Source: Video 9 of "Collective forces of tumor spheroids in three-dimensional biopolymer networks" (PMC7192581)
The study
The authors embed tumor cell spheroids and patient tumor pieces in collagen gels, measure how the gel deforms, and use simulations that assume a spherical shape to convert deformation into contractile pressure.

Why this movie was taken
It is part of a check on the spherical assumption. A spheroid of primary Luminal B breast cancer cells (usually 4,000 cells; exact line not stated) sits in 1.2 mg/ml collagen with 4 µm marker beads. Right: brightfield (4x) of the spheroid's equatorial plane, initial outline in red; arrows show matrix deformation from image tracking (color scale not given, probably magnitude). Left: polar plot; each point is the pressure calculated from one 5° segment, with dashed rings at 100, 250, 500 and 750 Pa. The printed coefficient of variation describes variation between directions. Panels are synchronized. The clock (h:min:s) runs from 0:00:00 to 21:40:00; images normally 10 min apart, starting after about 1 h of gel setting. No scale bar.

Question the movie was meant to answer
How does the calculated pressure compare between directions around the spheroid, and over time?

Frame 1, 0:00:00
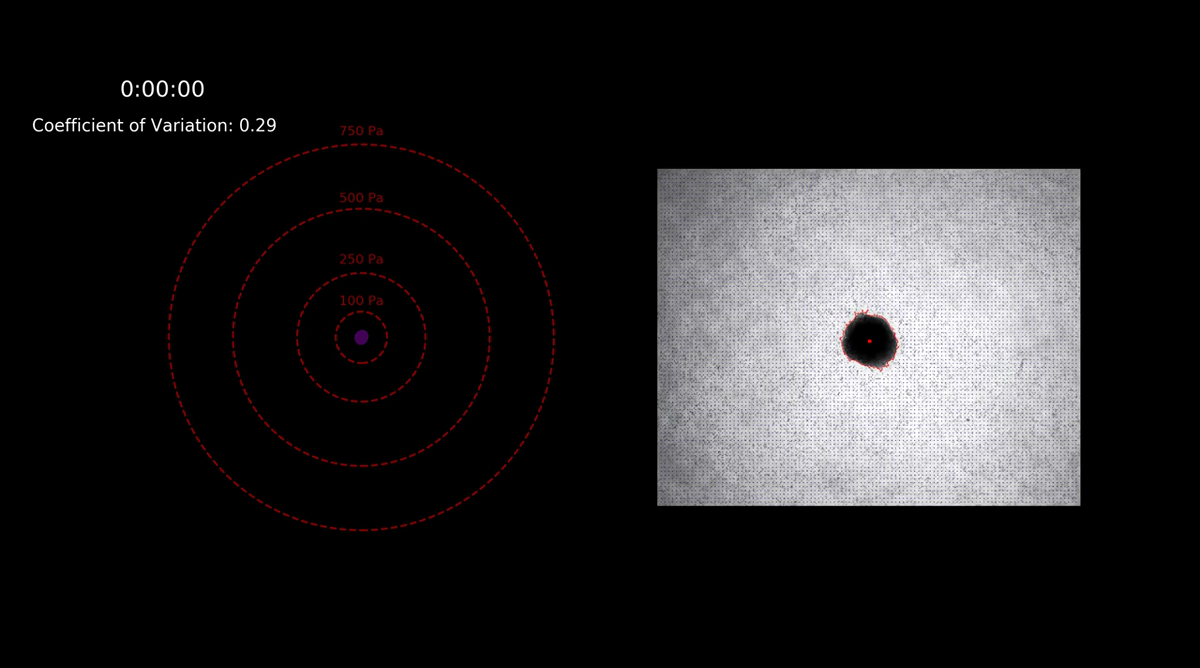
A ball of primary Luminal B breast cancer cells, probably a few thousand, sits in a soft collagen I network that it can grip and pull. In such spheroids, cells at the surface typically bind fibres through integrins, and actomyosin contraction hauls them inward, while cell-cell adhesions help join the individual pulls into a collective load. Collagen fibres buckle under compression and stiffen when stretched, so that load can travel many cell diameters into the gel, where the marker beads report it. The experiment asks whether the cells pull equally in all directions, since the pressure calculation treats the spheroid as a sphere.

At this point the cells have put almost no measurable new load on the matrix: the arrows are only dots across the gel, and all segments cluster near the centre of the plot, well inside the 100 Pa ring. This is partly by definition, because deformation is counted from about here, so any traction built up while the gel set would be missed. The coefficient of variation of 0.29 therefore probably reflects tracking noise around a tiny mean more than real directional pulling. The spheroid is compact, opaque and nearly round, with a slightly uneven rim and no invading strands resolvable at this magnification.

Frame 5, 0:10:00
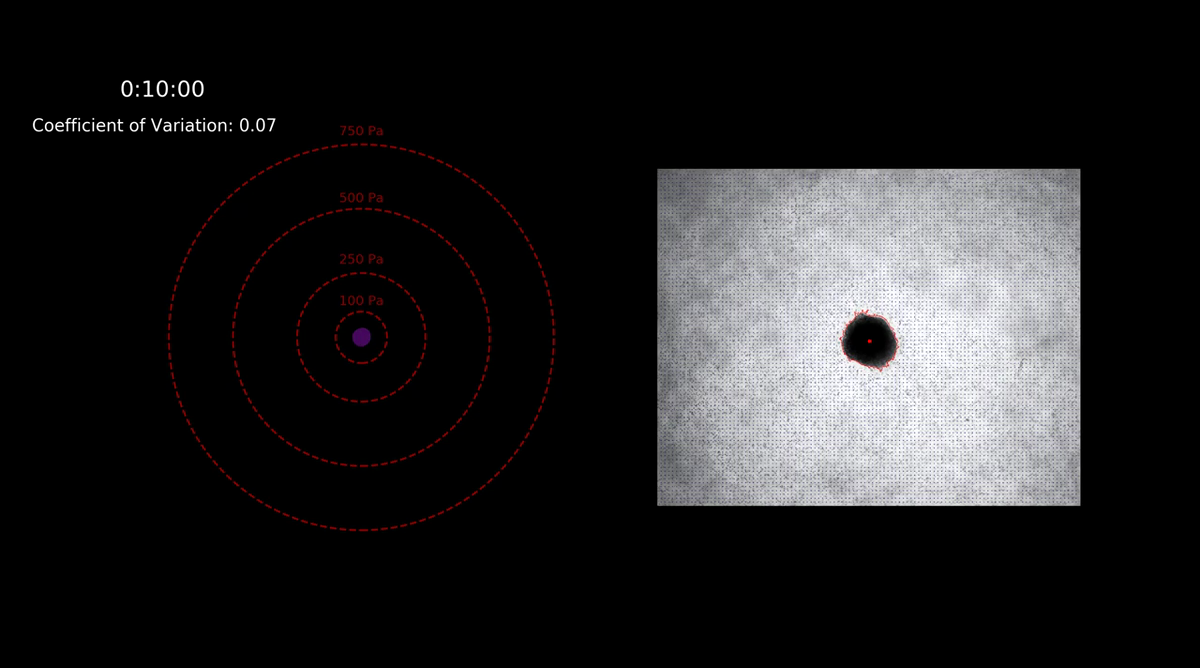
The spheroid may have begun loading the collagen, but only slightly. The calculated pressures spread a little further from the centre and form a rounder cluster, still well inside the 100 Pa ring, while matrix deformation remains too small to resolve as arrows. The coefficient of variation falls from 0.29 to 0.07. This fits the earlier reading that the first value was mostly noise around a tiny mean, since a small pull shared by all directions would raise the mean and shrink the relative spread.

Surface cells are probably tensioning fibres they already hold, as ten minutes is ample for actomyosin to contract. An even pull would fit many cells acting around the whole rim, but at this amplitude the evenness could also come from gel settling or slight thermal change, or from the way near-zero deformations are converted to pressure. The spheroid still essentially fills its initial outline, with no invading strands visible, so any contraction has not measurably changed its shape.

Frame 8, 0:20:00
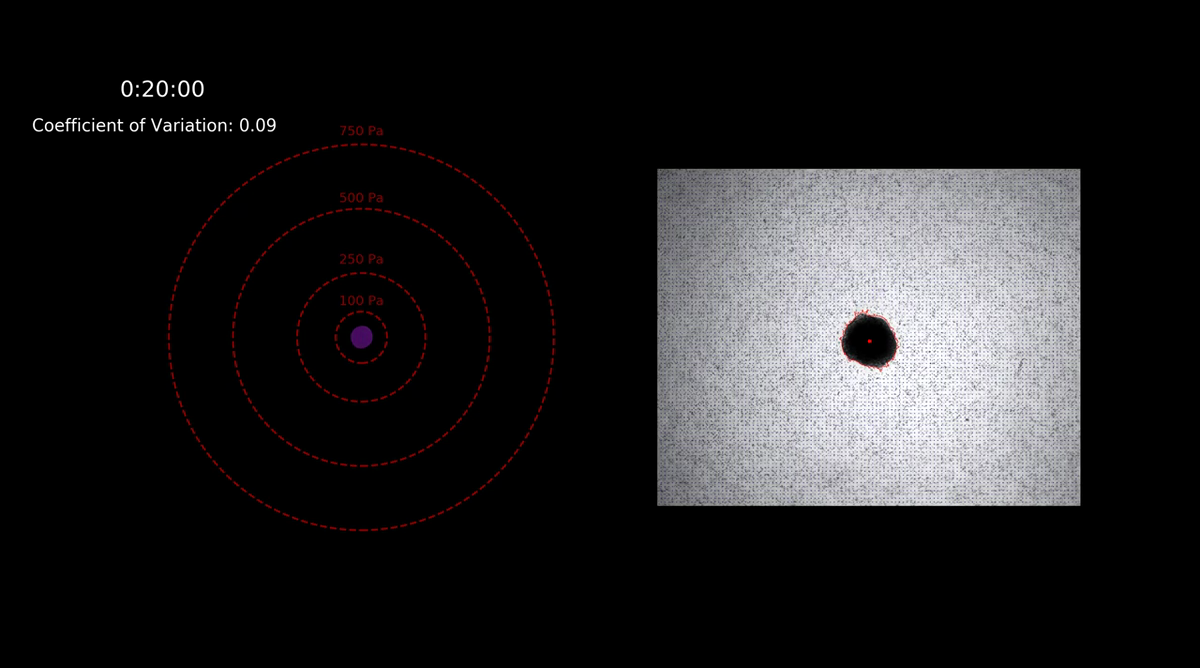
The spheroid is already adding load to the collagen at a steady pace. Calculated pressure rises by about as much as in the previous ten minutes, from roughly 14 to 22 Pa on average, or close to 50 Pa per hour, although every segment is still well inside the 100 Pa ring and matrix deformation remains too small to draw as arrows. The rise in coefficient of variation from 0.07 to 0.09 is too small at such low pressures to show that one side pulls harder.

Two equal steps in a row fit surface cells gradually recruiting and tensioning fibres around the whole rim, probably limited by how quickly they form and strengthen adhesions rather than by myosin, which contracts within minutes. The patchy shading has cleared and the beads look crisper, so the optics or focus changed, and part of this small signal could still be tracking error or the gel equilibrating. The cells keep their compact shape against the initial outline, with no resolvable invasion, so any force so far comes without visible reshaping.

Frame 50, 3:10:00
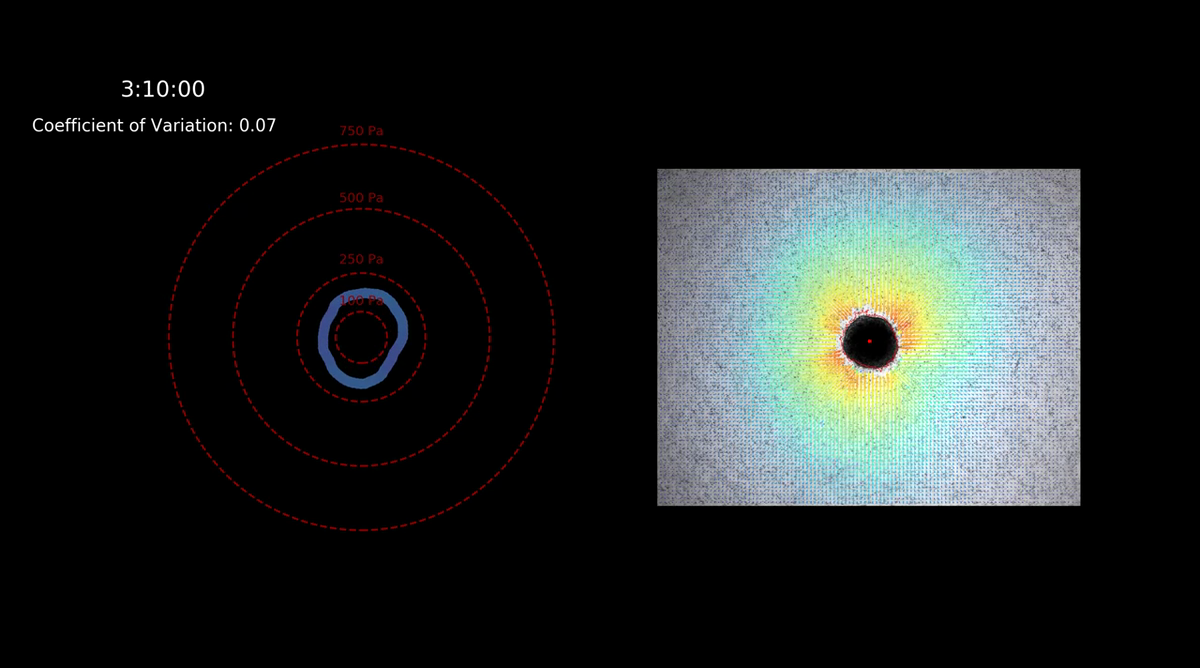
The spheroid is now clearly contracting its matrix. Calculated pressure climbs steadily at about 50 Pa per hour, averages 100 Pa around 1:40 and reaches roughly 140 to 180 Pa, while deformation spreads from the rim over several spheroid diameters and fades with distance. That graded, spheroid-centred field makes gel settling or thermal drift an unlikely main cause. A rise over hours, much slower than a single actomyosin contraction, probably reflects surface cells adding and strengthening adhesions, extending protrusions and ratcheting fibres inward as the collagen stiffens under stretch.

The pull is shared around the rim but not perfectly. Between about 1:00 and 2:00 two opposite sides lead the flanks between them by roughly a fifth, lifting the coefficient of variation to 0.10 at 1:30; by 3:10 the lead is nearer an eighth and the variation 0.07. Cells on the leading sides may have engaged first, or the gel there may have been tauter. From about 2:10 one sector of a flank lags most, ending about 14% below the mean and denting the pressure ring, with visibly weaker deformation beside it. Cells there may hold fewer fibres, or the local collagen may differ. Still, most directions load together; connected fibres also blend neighbouring segments. The cell mass changes little in size, with no invading strands resolvable.

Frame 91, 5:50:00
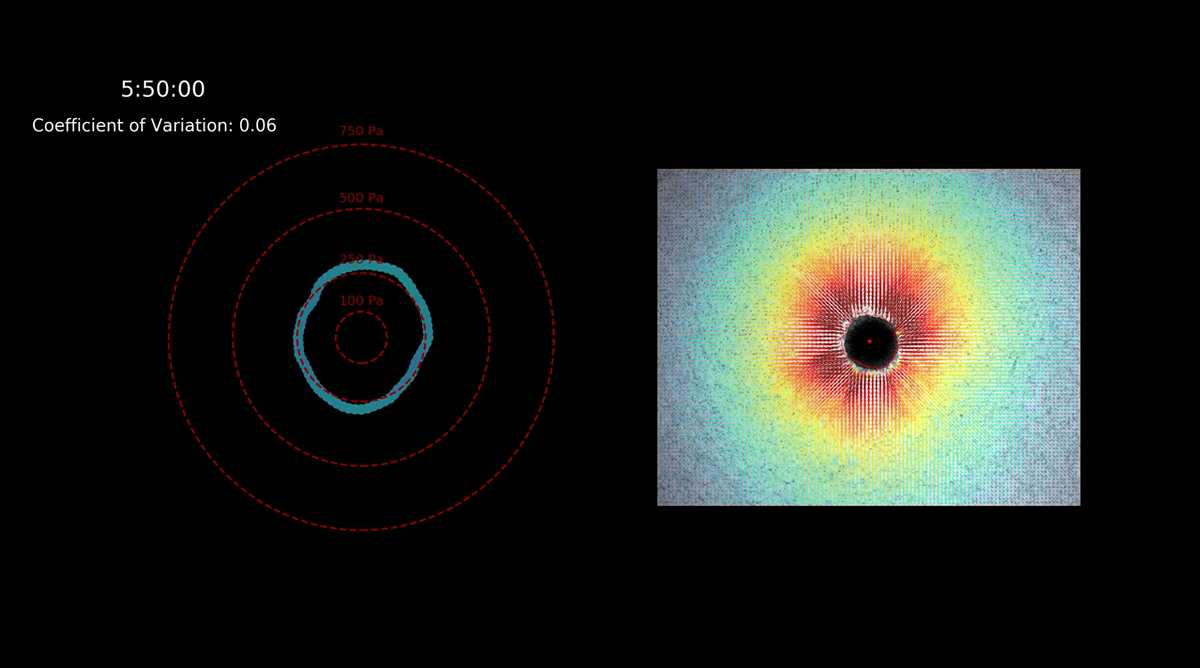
The spheroid keeps tightening its grip on the collagen. Calculated pressure rises from roughly 140–180 Pa to about 225–290 Pa, passing 250 Pa in most directions. The climb slows, from about 45–50 Pa per hour early in the interval to nearer 27 by its end. Surface cells are probably still adding and reinforcing adhesions, but with fewer slack fibres left to recruit and more of their myosin capacity engaged against a stretched network.

Directions first even out, then part again. The lead of the two opposite sides over the flanks shrinks to about 6–7% near 4:10–4:30 and is back to about 11% by 5:50, so flank cells probably engaged later without the underlying asymmetry disappearing. Strong inward displacement now surrounds most of the rim, yet the sector that lagged at 3:10 gains no ground in proportion, staying about 12–14% below the mean. A lasting difference in its cells or collagen therefore looks likelier than a late start. Variation is still only 0.06–0.07. The cell mass does not shrink; its outline grows rounder, receding slightly on one side and filling past the initial outline on the other, which may include a small shift of the whole mass. Arrows now cover the rim and could hide thin invading strands.

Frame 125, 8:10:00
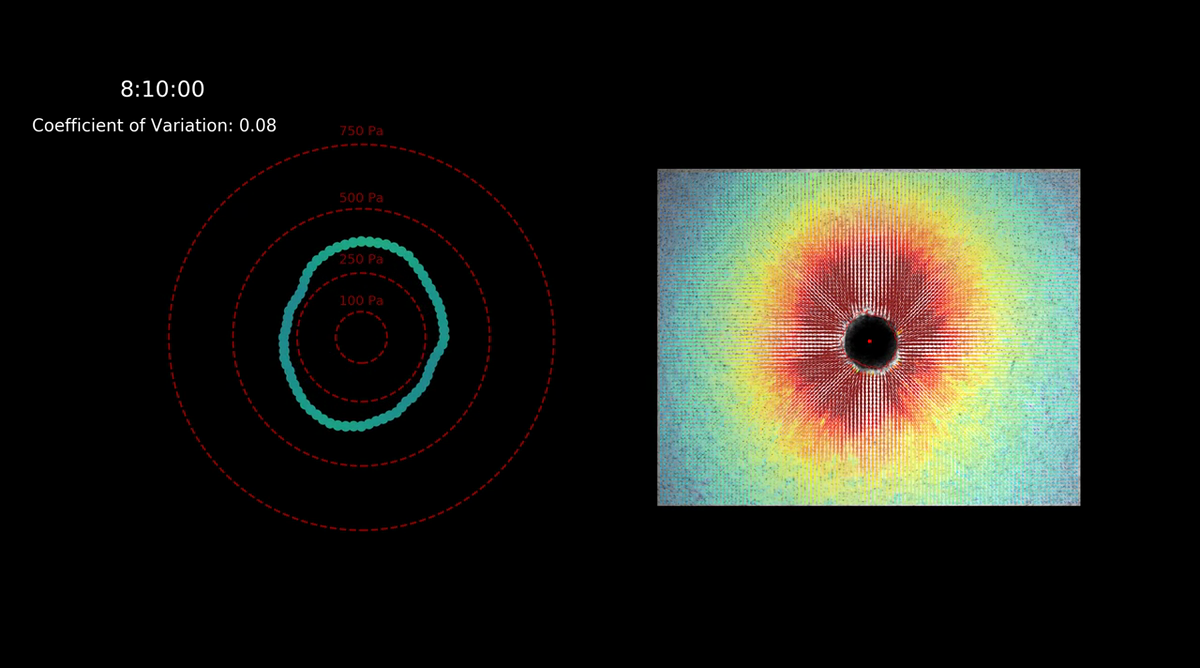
The spheroid keeps raising its load at close to the pace it had reached before, about 30 Pa per hour on average. Calculated pressure climbs from about 225–290 to roughly 290–375 Pa, with every direction now past 250 Pa, and strong deformation reaches further into the collagen. Because the climb has stopped slowing, my earlier suggestion that slack fibres and myosin capacity were running short looks less likely. Surface cells are probably still reinforcing adhesions and hauling in successive lengths of fibre.

The strong axis that began to return before 5:50 is now restored. Its two opposite sides gain about 65–90 Pa and the flanks between them about 55–60, so they lead by roughly 16%, not far short of the early lead at 1:00–2:00, lifting the variation from 0.06 to 0.08. Tension may be aligning and stiffening collagen along that axis, giving cells firmer anchorage. But the same axis showed when the gel had barely been stretched, so pre-existing fibre alignment or uneven cells could do the same. The spread is still small, and the compact mass shows no resolvable shrinkage or invading strands.

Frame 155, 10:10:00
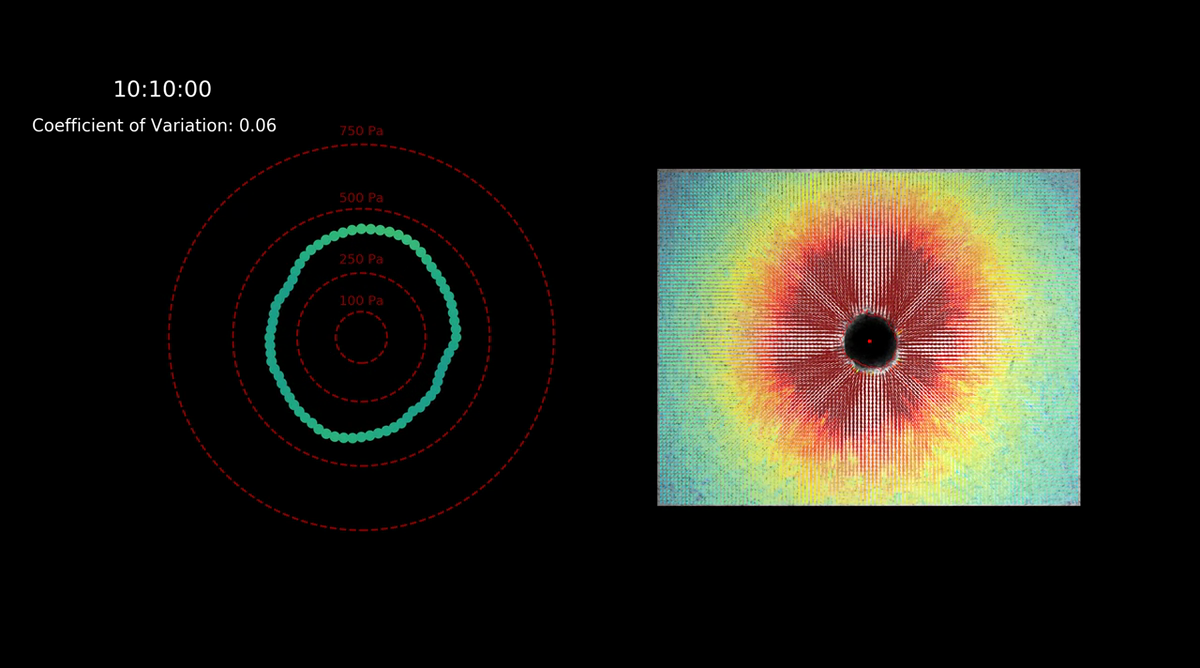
The spheroid keeps adding load at a slightly gentler pace, about 25 Pa per hour on average, taking calculated pressure from about 290–375 to roughly 335–425 Pa. Strong deformation spreads outward, so ever more distant collagen is being drawn in, probably as surface cells strengthen adhesions and stretched fibres pass tension along. The rise is interrupted by brief dips of about 7 Pa at 8:30 and 9:50, each undone within ten minutes. Because all directions share them, they may come from focus or tracking rather than from synchronised cell relaxation.

Pulling also evens out again: the weaker flanks gain about as much as the stronger axis, roughly 45–55 Pa each, and the dents gain about 45–50 Pa, lowering variation from 0.08 to 0.06. The axis persists without growing, which weakens my earlier idea that tension-driven fibre alignment reinforces it; a fixed feature of the gel or spheroid fits better. The cell mass keeps its size, with no resolvable invasion.

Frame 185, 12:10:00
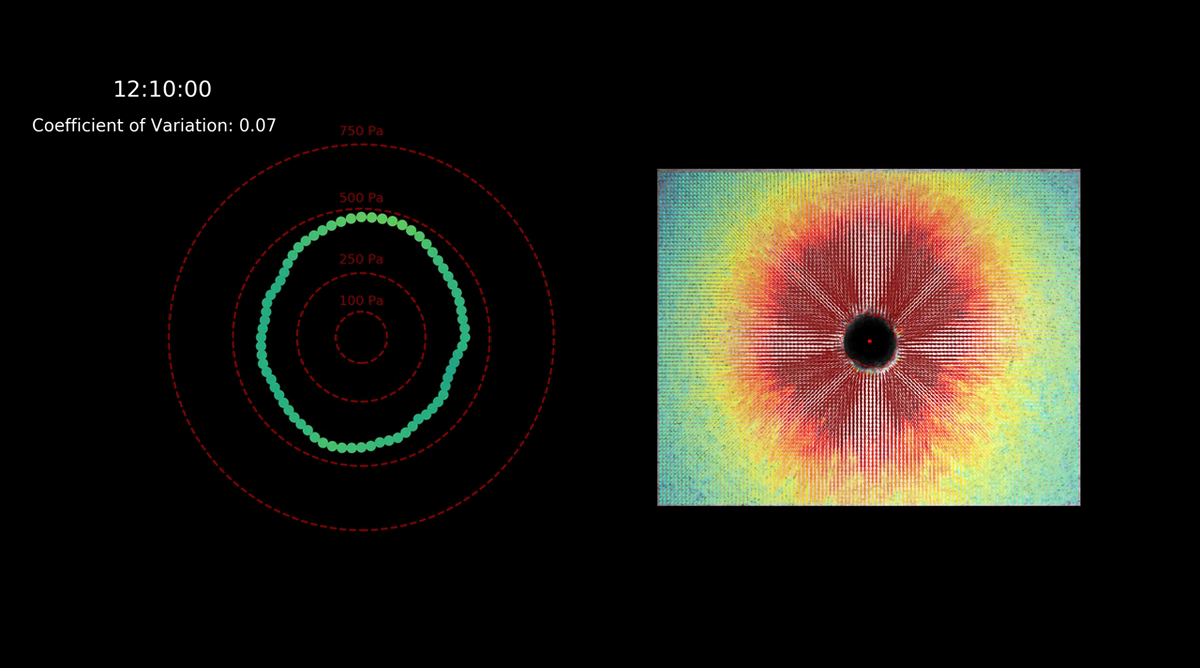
The spheroid is still tightening the collagen, but more slowly: a little under 20 Pa per hour, after roughly 30 and then 25 in the two preceding intervals. Calculated pressure rises from about 335–425 to roughly 370–470 Pa, and the strongly deformed collagen zone widens slightly. This continued slowing makes a limit more plausible than I allowed at 8:10. Surface cells may be using up their spare myosin capacity, or the stretched fibres may be harder to draw in.

Nearly every direction gains about a tenth of its previous value, so the ring grows while keeping its elongated shape, and variation moves only from 0.06 to 0.07. Such proportional growth fits a fixed unevenness in cells or gel, rather than a site newly recruiting force. The strong axis runs where less distant gel is in view, but it was already present when deformation stayed near the spheroid, so the conversion is unlikely to be its main cause. The cell mass stays compact, without resolvable invading strands.

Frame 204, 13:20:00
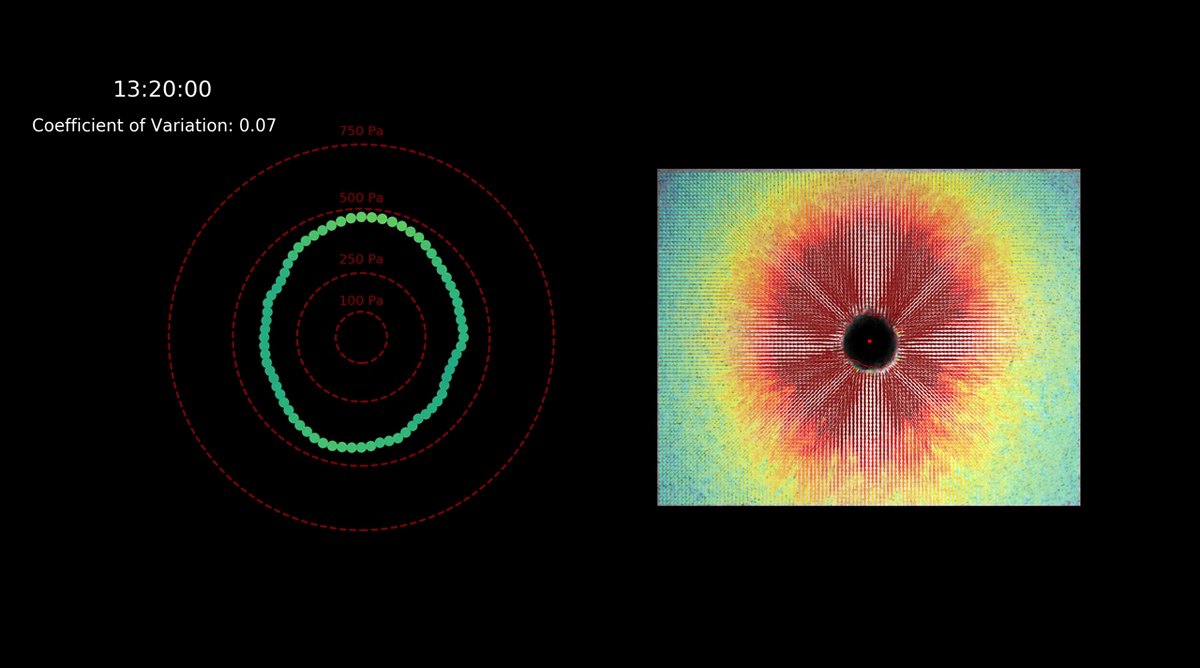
The spheroid first keeps adding load at its previous pace, then seems to slip. Calculated pressure climbs by about 15 Pa until 13:00, a little under 20 Pa per hour, the strongest side coming close to 490 Pa, then falls by about 15–20 Pa in twenty minutes. The strong axis ends where it started, near 465 and 425 Pa, while the flanks finish perhaps 5–10 Pa lower.

A limit, with surface cells' myosin balanced against stretched, stiffened collagen, would flatten the curve rather than reverse it. Plastic creep of fibres would let the gel move further inward, not back, so a real drop means cells slackened or lost adhesions. Because all directions retreat together within minutes and in similar proportion, a focus or tracking shift is more likely than coordinated relaxation, and the lack of net gain here rests on that dip.

Variation stays at 0.07 and the ring keeps its elongated shape, again favouring a fixed unevenness. The cell mass remains compact, without resolvable invasion.

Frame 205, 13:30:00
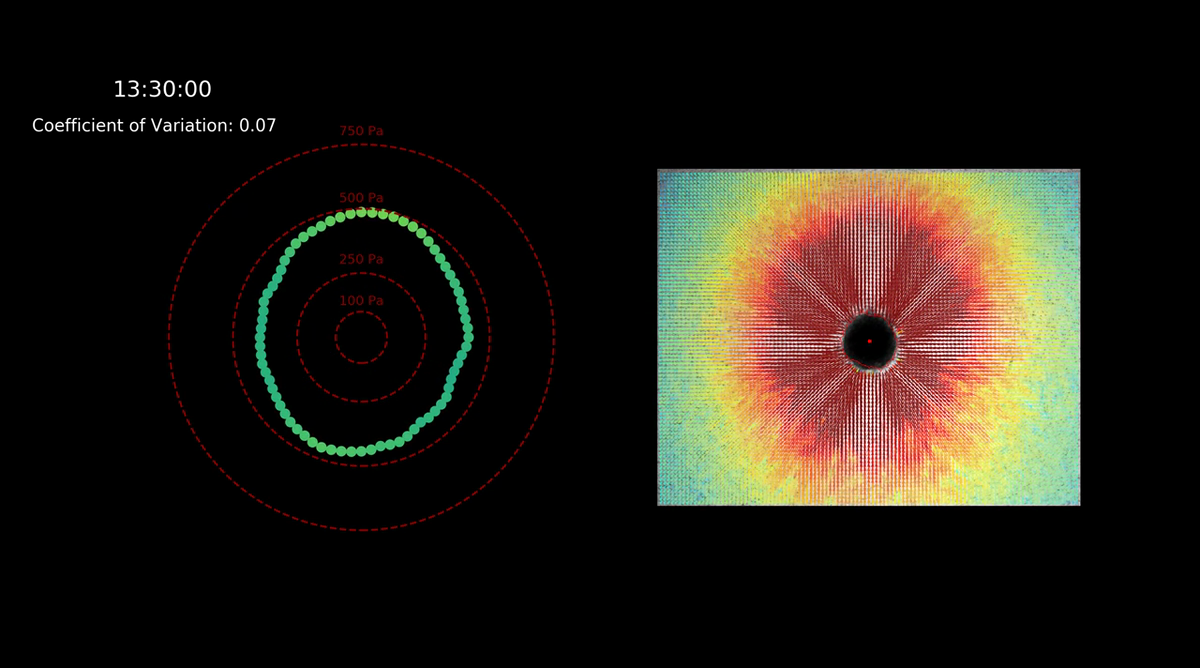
The spheroid's apparent slackening has reversed. Calculated pressure rises by about 15–20 Pa in every direction within ten minutes, returning the strongest side to roughly 485–490 Pa, about its 13:00 level, while the weakest segments reach about 380 Pa. This quick, whole-rim recovery makes lost adhesions or coordinated relaxation less likely as the cause of the dip, and favours a brief focus or tracking shift.

Measured from 12:10, the cells have gained about 15 Pa in eighty minutes, with none of it after 13:00. That hints at further slowing toward a limit from myosin capacity or stiffened collagen, but the rebound has only just undone the dip and cannot settle the rate. The strong axis and the dent survive both the fall and the recovery, with variation still 0.07, so the unevenness is stable even when its size wobbles. The cell mass shows no resolvable change.

